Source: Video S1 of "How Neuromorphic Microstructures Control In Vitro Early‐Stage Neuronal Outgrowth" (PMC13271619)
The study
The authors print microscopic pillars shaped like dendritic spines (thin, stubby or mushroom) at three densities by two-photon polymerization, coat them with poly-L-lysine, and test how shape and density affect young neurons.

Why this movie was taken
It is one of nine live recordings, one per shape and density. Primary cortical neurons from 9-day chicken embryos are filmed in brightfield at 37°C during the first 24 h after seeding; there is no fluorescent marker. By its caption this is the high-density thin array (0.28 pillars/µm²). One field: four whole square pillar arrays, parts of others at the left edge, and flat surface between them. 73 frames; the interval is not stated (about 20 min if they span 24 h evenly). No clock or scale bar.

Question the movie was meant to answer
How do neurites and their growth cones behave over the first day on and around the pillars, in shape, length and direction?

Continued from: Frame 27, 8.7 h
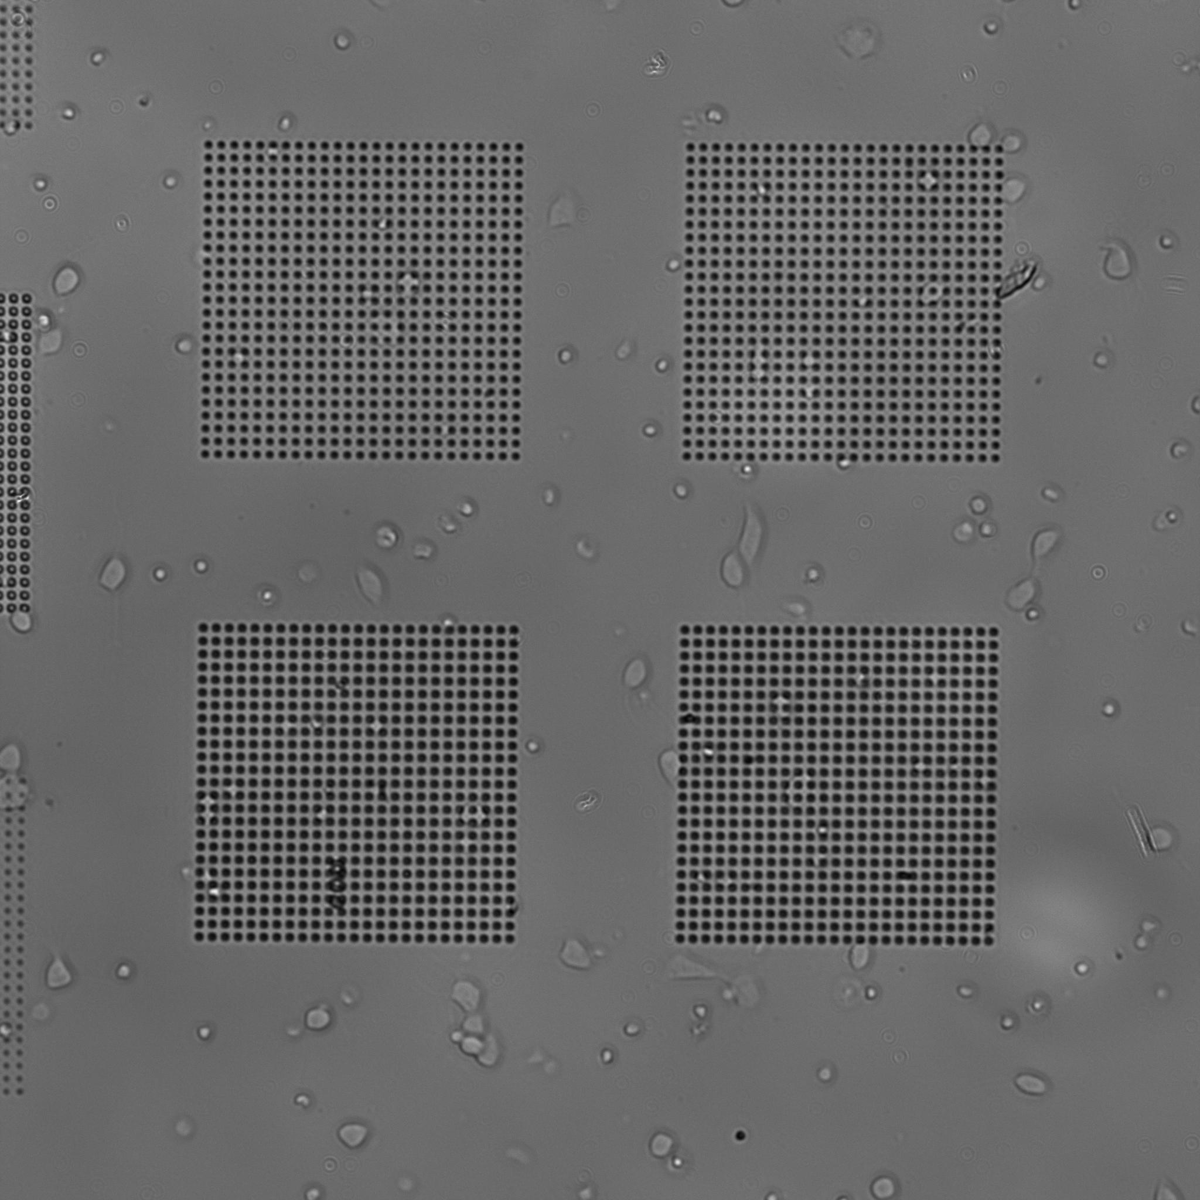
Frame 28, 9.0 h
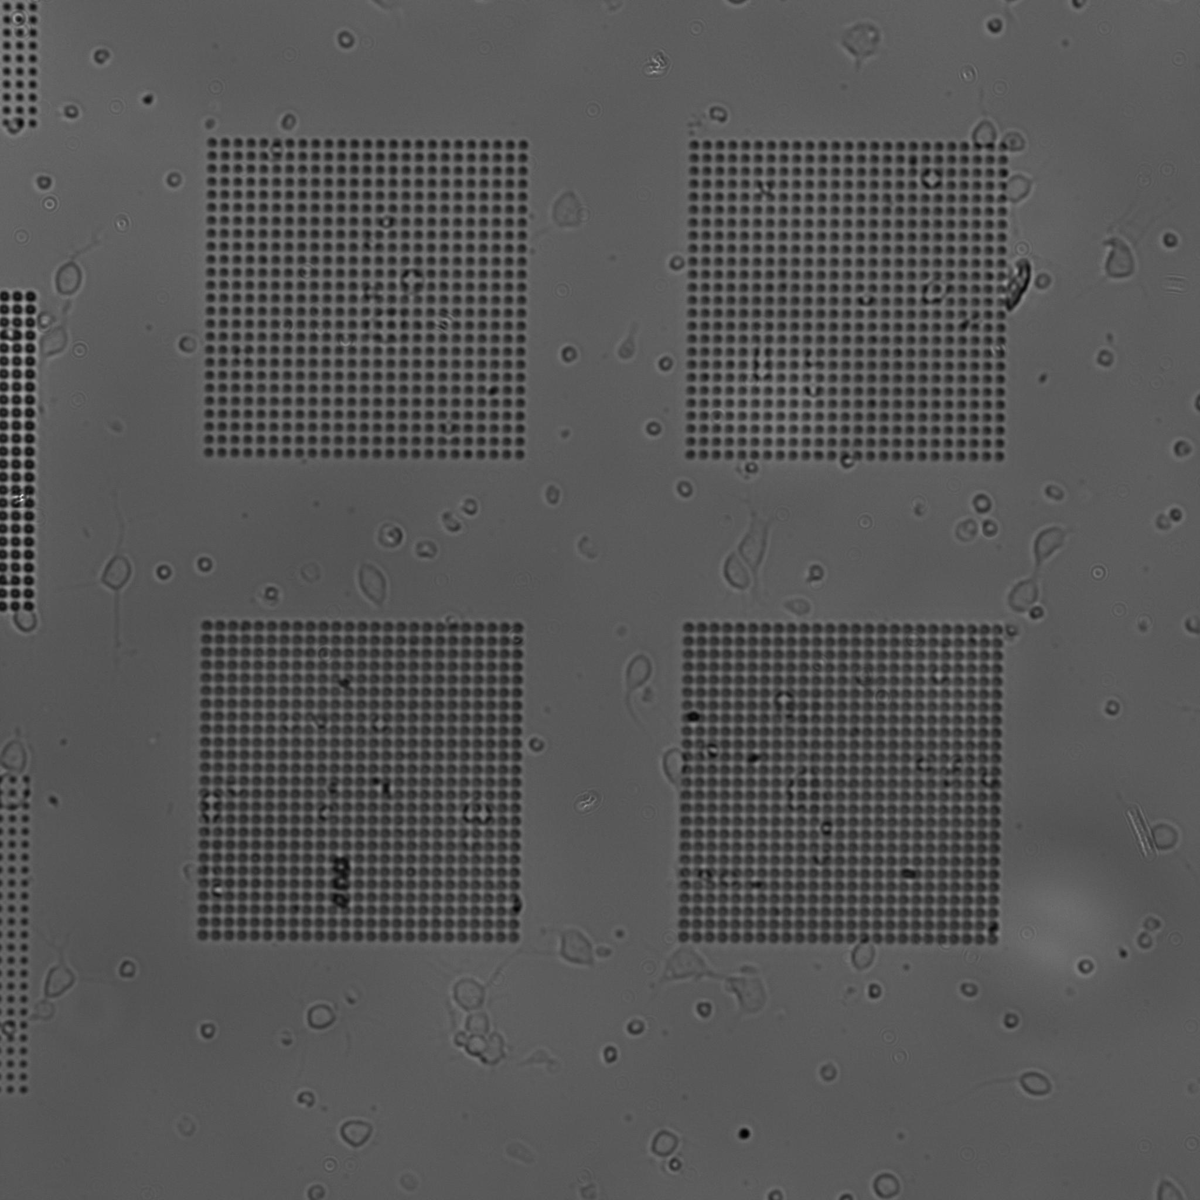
The neurons have kept the process architecture that was hidden at 8.7 h. Long neurites reappear together as the focus returns to the floor, so this is persistence rather than 20 min of growth. Below the lower left array, the angular neuron's thin process still meets the neighbouring cluster's neurite, about four hours after they first seemed to touch, so adhesion there is probably stable. The bipolar neuron left of that array keeps its long, opposite neurites, as microtubule-supported shafts would.

The wedge-shaped cell beneath the lower right array now looks triangular, with processes towards its neighbour and away from it; this may be renewed tension, though focus could contribute. The spindle above that array slips back towards its partner by under one spacing and keeps a forked upper end and a lower process.

The neuron at the upper right array's right edge has one neurite pointing away from the pillars and another running down along the edge, so direction is mixed even within one cell. Among the posts, the column-aligned link in the lower right array and the oblique neurite in the upper right array are still in place, several hours after they formed.

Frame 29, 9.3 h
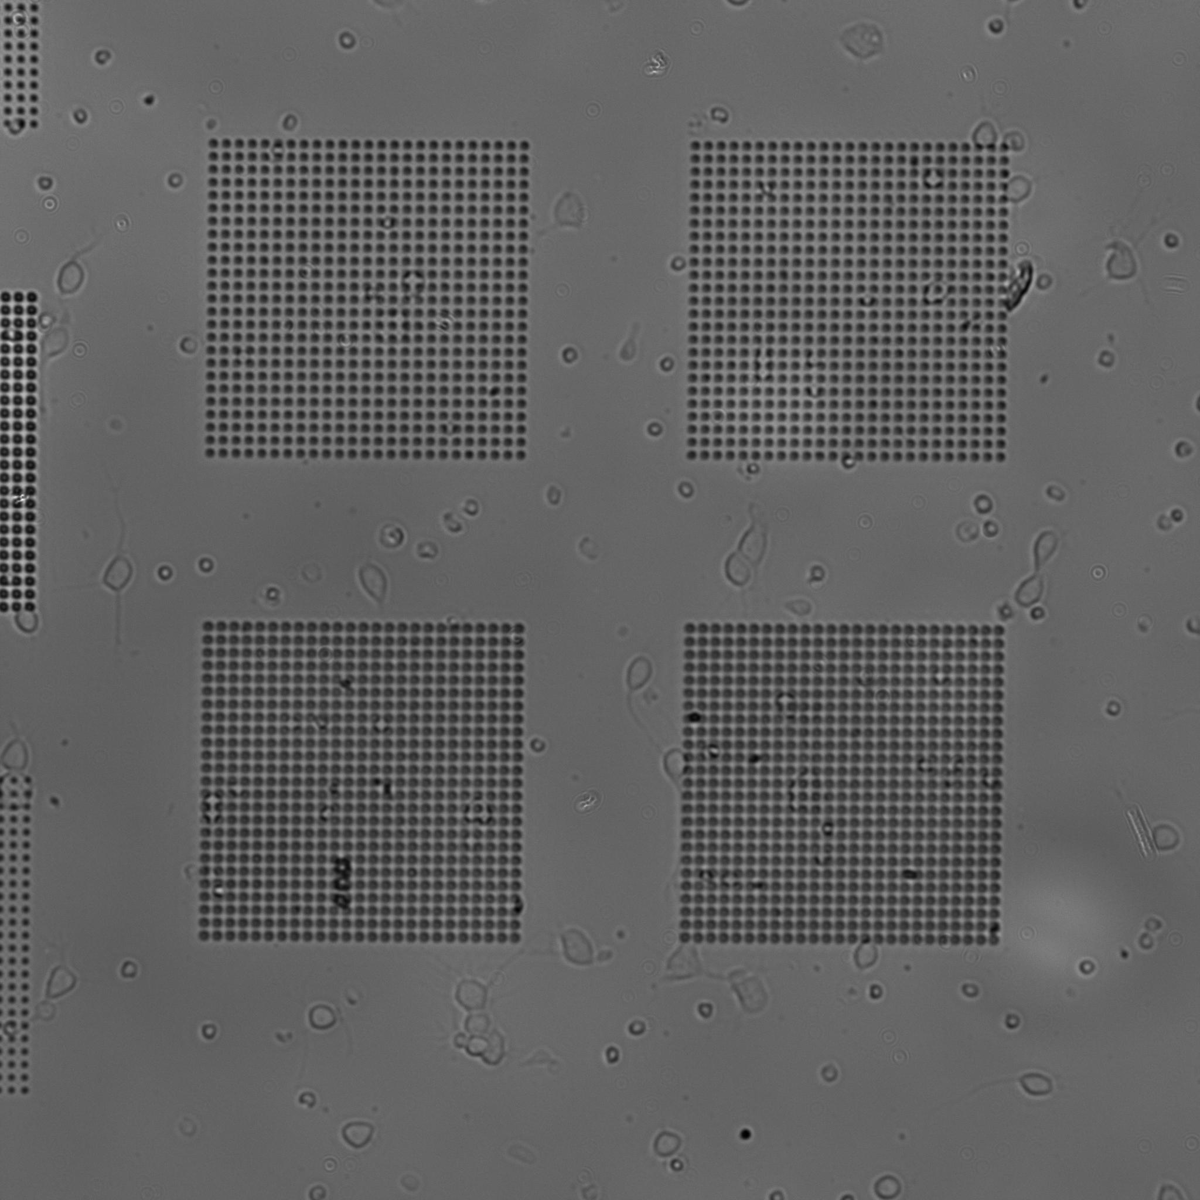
The linked neurons near the lower right array's upper right corner pull together: their somata end up about half a pillar spacing closer, the thin link shortens to a narrow waist, and the upper cell's outward corner disappears as it swings into line with its partner. Actomyosin contraction along the link, with weakening adhesion on the far sides, would explain this. It reverses the relaxation seen by 8.7 h, so the contact behaves as an elastic tether under fluctuating tension.

Left of that array, the curved neurite again traces all the way to the soma lodged against the outer pillars, as it did in the first hour, so this contact has lasted. That soma tapers along the array's edge, and a faint thread lies farther down beside the outer column. If they are one neurite, it is following the pillar boundary, perhaps by edge adhesion, but the gap between them leaves this unproven.

Among the posts of the lower right array, the link between the two lodged somata shows no clear change.

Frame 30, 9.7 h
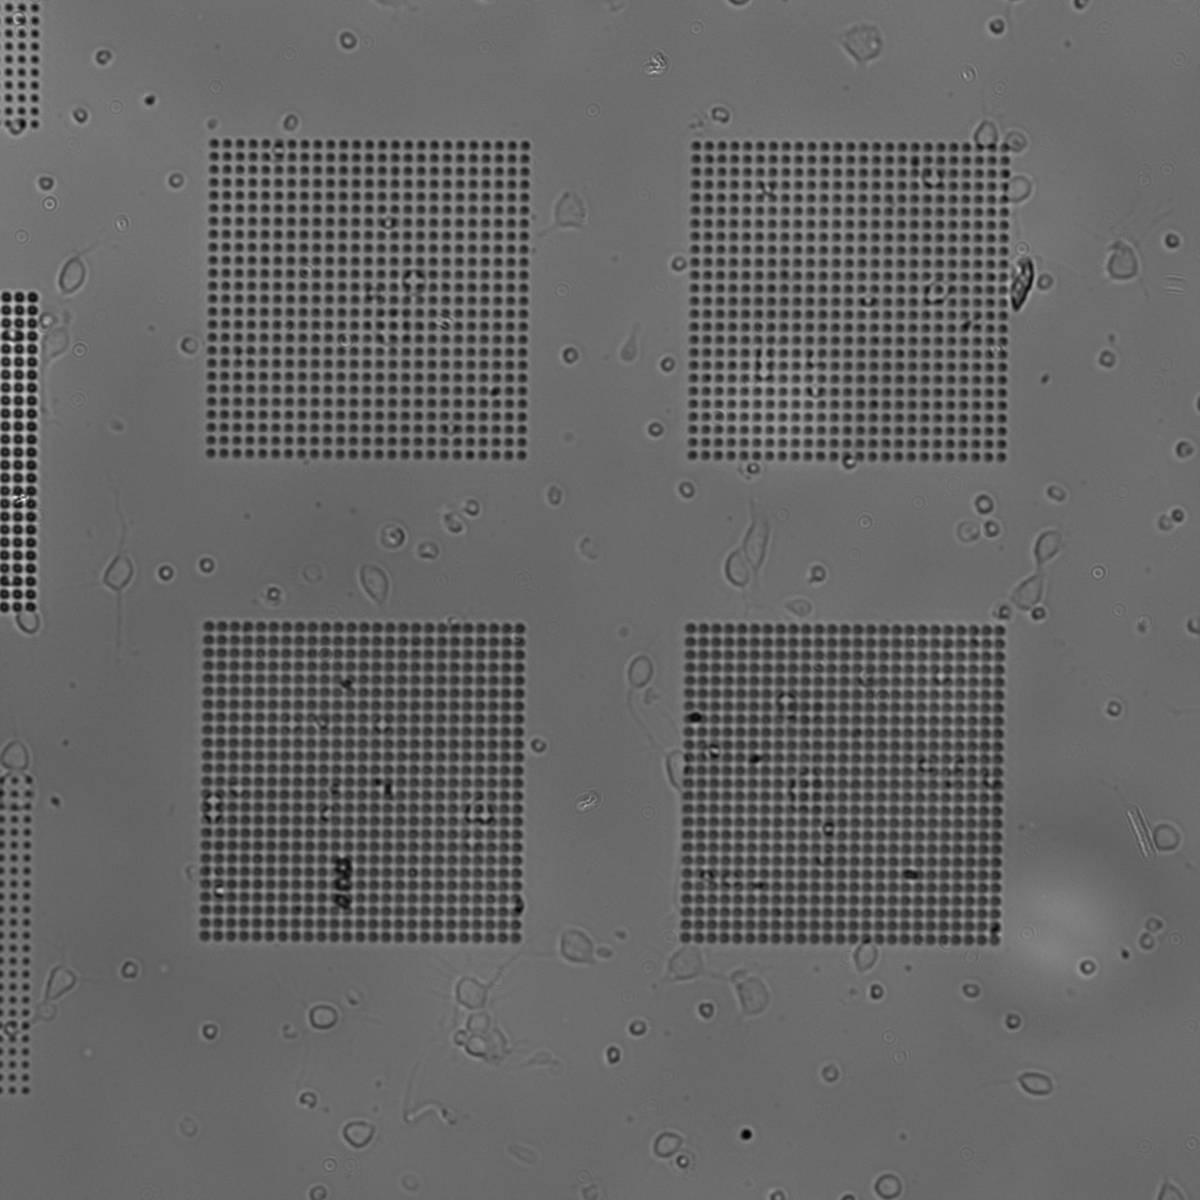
The neuron lodged against the lower right array settles further into the pillar boundary. Its exposed outline narrows from rounded to a thin teardrop, shifts slightly along the edge, and still holds the curved neurite from its neighbour. The faint thread beside the outer column now lines up with its tapered end, which makes a single edge-following neurite more likely. The soma is probably squeezing in between or behind the outer posts, where more coated surface is within reach, though the pillars could simply hide part of it.

In the linked pair near that array's upper right corner, the lower soma becomes triangular and the two move slightly apart again along a tapered link, so tension continues to fluctuate. The spindle in the close pair lengthens and extends a thin thread from its upper end.

Below the clustered neurons, a bent, branched strand appears within one frame. It could be a neurite with a spread growth cone, but its sudden arrival also fits a drifting process fragment. Inside the lower right array, the column-aligned link between two lodged somata is still traceable.

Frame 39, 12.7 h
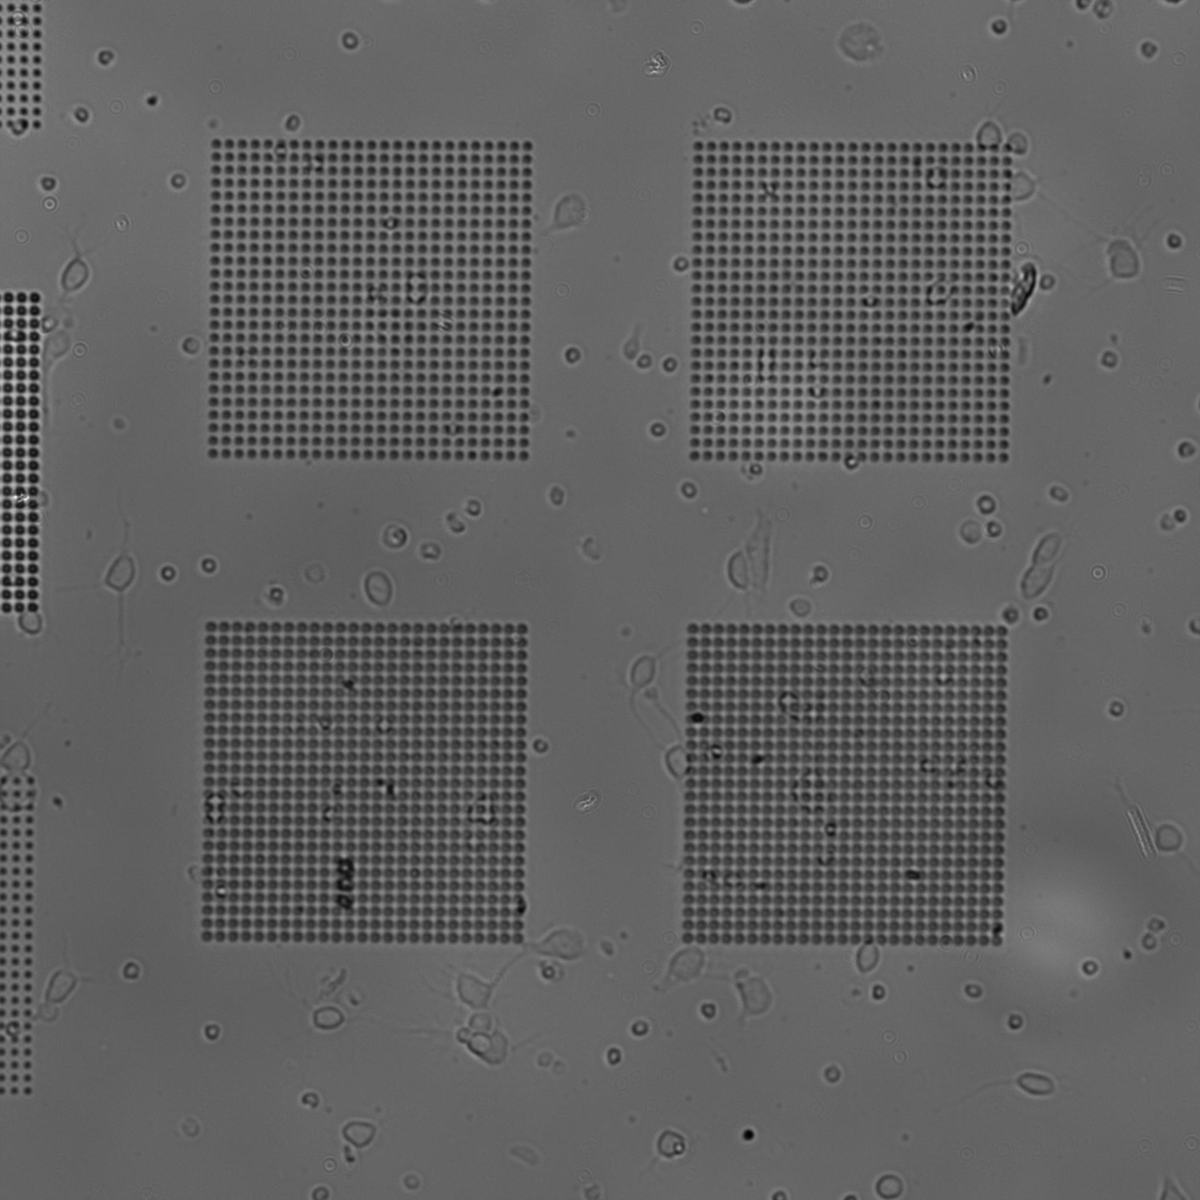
Over three hours, neurons adjust their positions along existing links and add new ones, as expected if adhesion and actomyosin tension keep competing. Below the lower left array, the angular neuron's soma moves towards the array corner and draws out into a taper meeting the cluster's neurite, and the soma to the left of the cluster now reaches it with a thin thread. In the pair near the lower right array's upper right corner, the link widens and the somata end up abutting in line.

Left of the lower right array, the second of the two original strands to the edge-lodged soma thickens by about 11 h. That soma flattens to a sliver at 10.3 h, with a thread continuing along the outer posts, and is rounder again by 11.0 h, so any squeezing was reversible. Its neighbour extends a process to the array's second row, where it ends at the posts by 12.7 h.

Right of the upper right array, a long thread now joins the multipolar neuron to the edge soma as well, so neighbouring cells as well as posts could be its target. The angular cell at the top has rounded up, perhaps losing adhesion. The bent strand is gone, favouring drift. Inside the lower right array, the column-aligned link persists.

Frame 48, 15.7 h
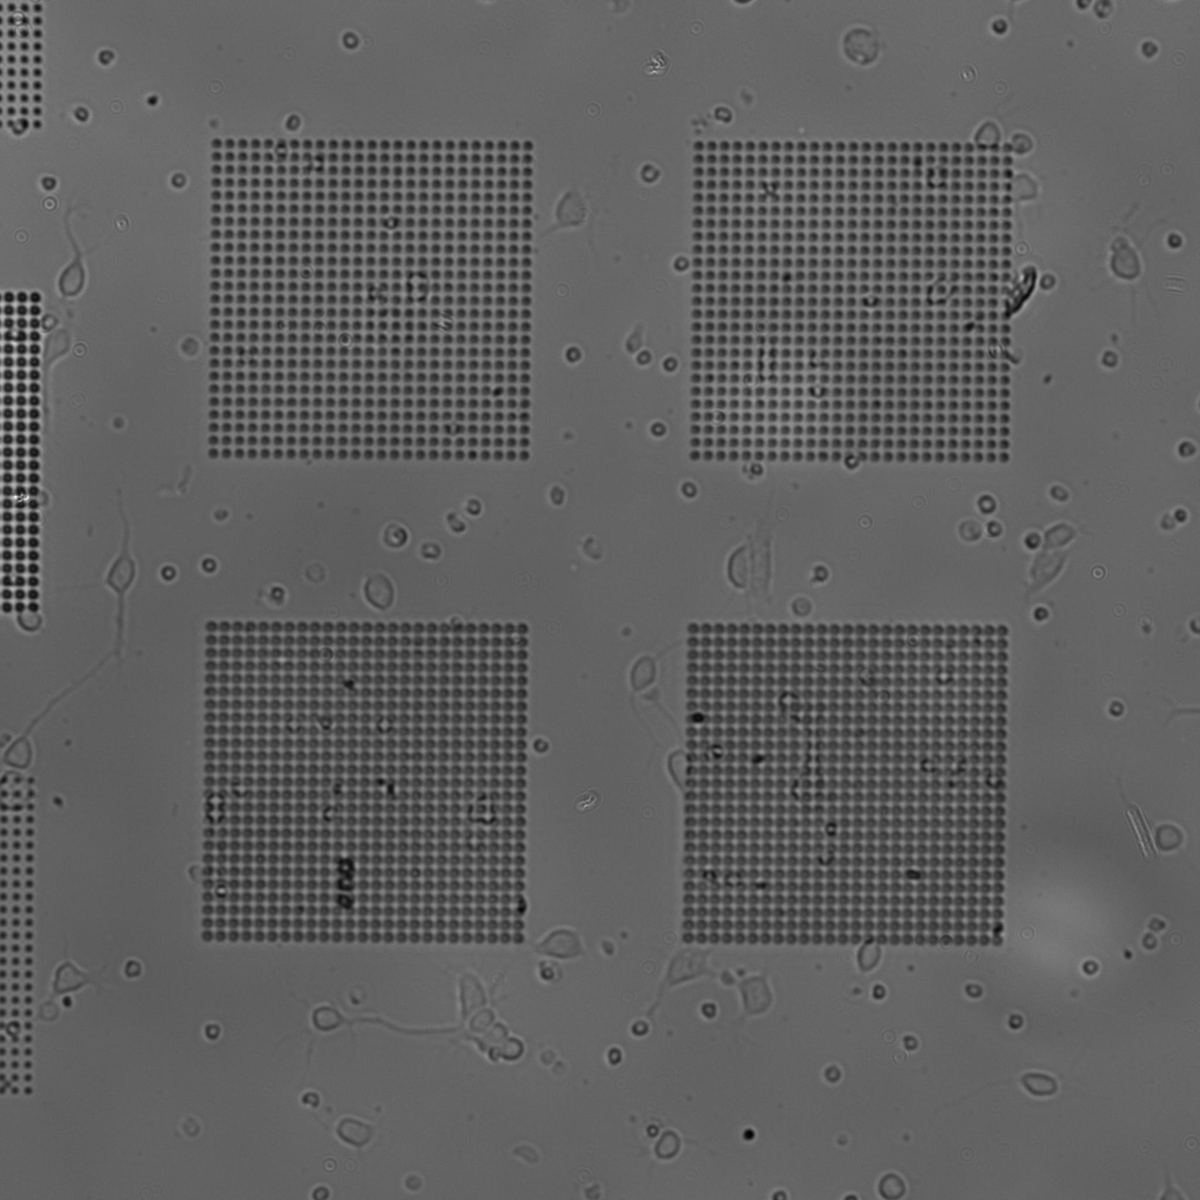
Several neurons are now committing growth to a few long neurites while dropping weaker links. The bipolar neuron left of the lower left array meets a process from the soma beside the far-left array, making a continuous path between them by 13.3 h that thickens afterwards. Below the lower left array, a neuron's thin process towards the cluster becomes a thick, continuous neurite, probably as microtubules fill it. The angular neuron at the array corner nearly loses its tapered connection to the cluster, so the contact I called stable was reversible. The multipolar neuron right of the upper right array also no longer shows its thread to the edge soma, although its other neurites remain visible.

Inside the lower right array, the thin process between the two lodged somata widens between 13.3 and 14.0 h until it fills the gap between two columns, its edges scalloped by the posts on either side. Cytoplasm is probably moving into a neurite that had held this path since the first hours. Inside the upper right array, a soma stretched along a column now has two fine processes forking from its upper end, so growth among the posts is not limited to columns.

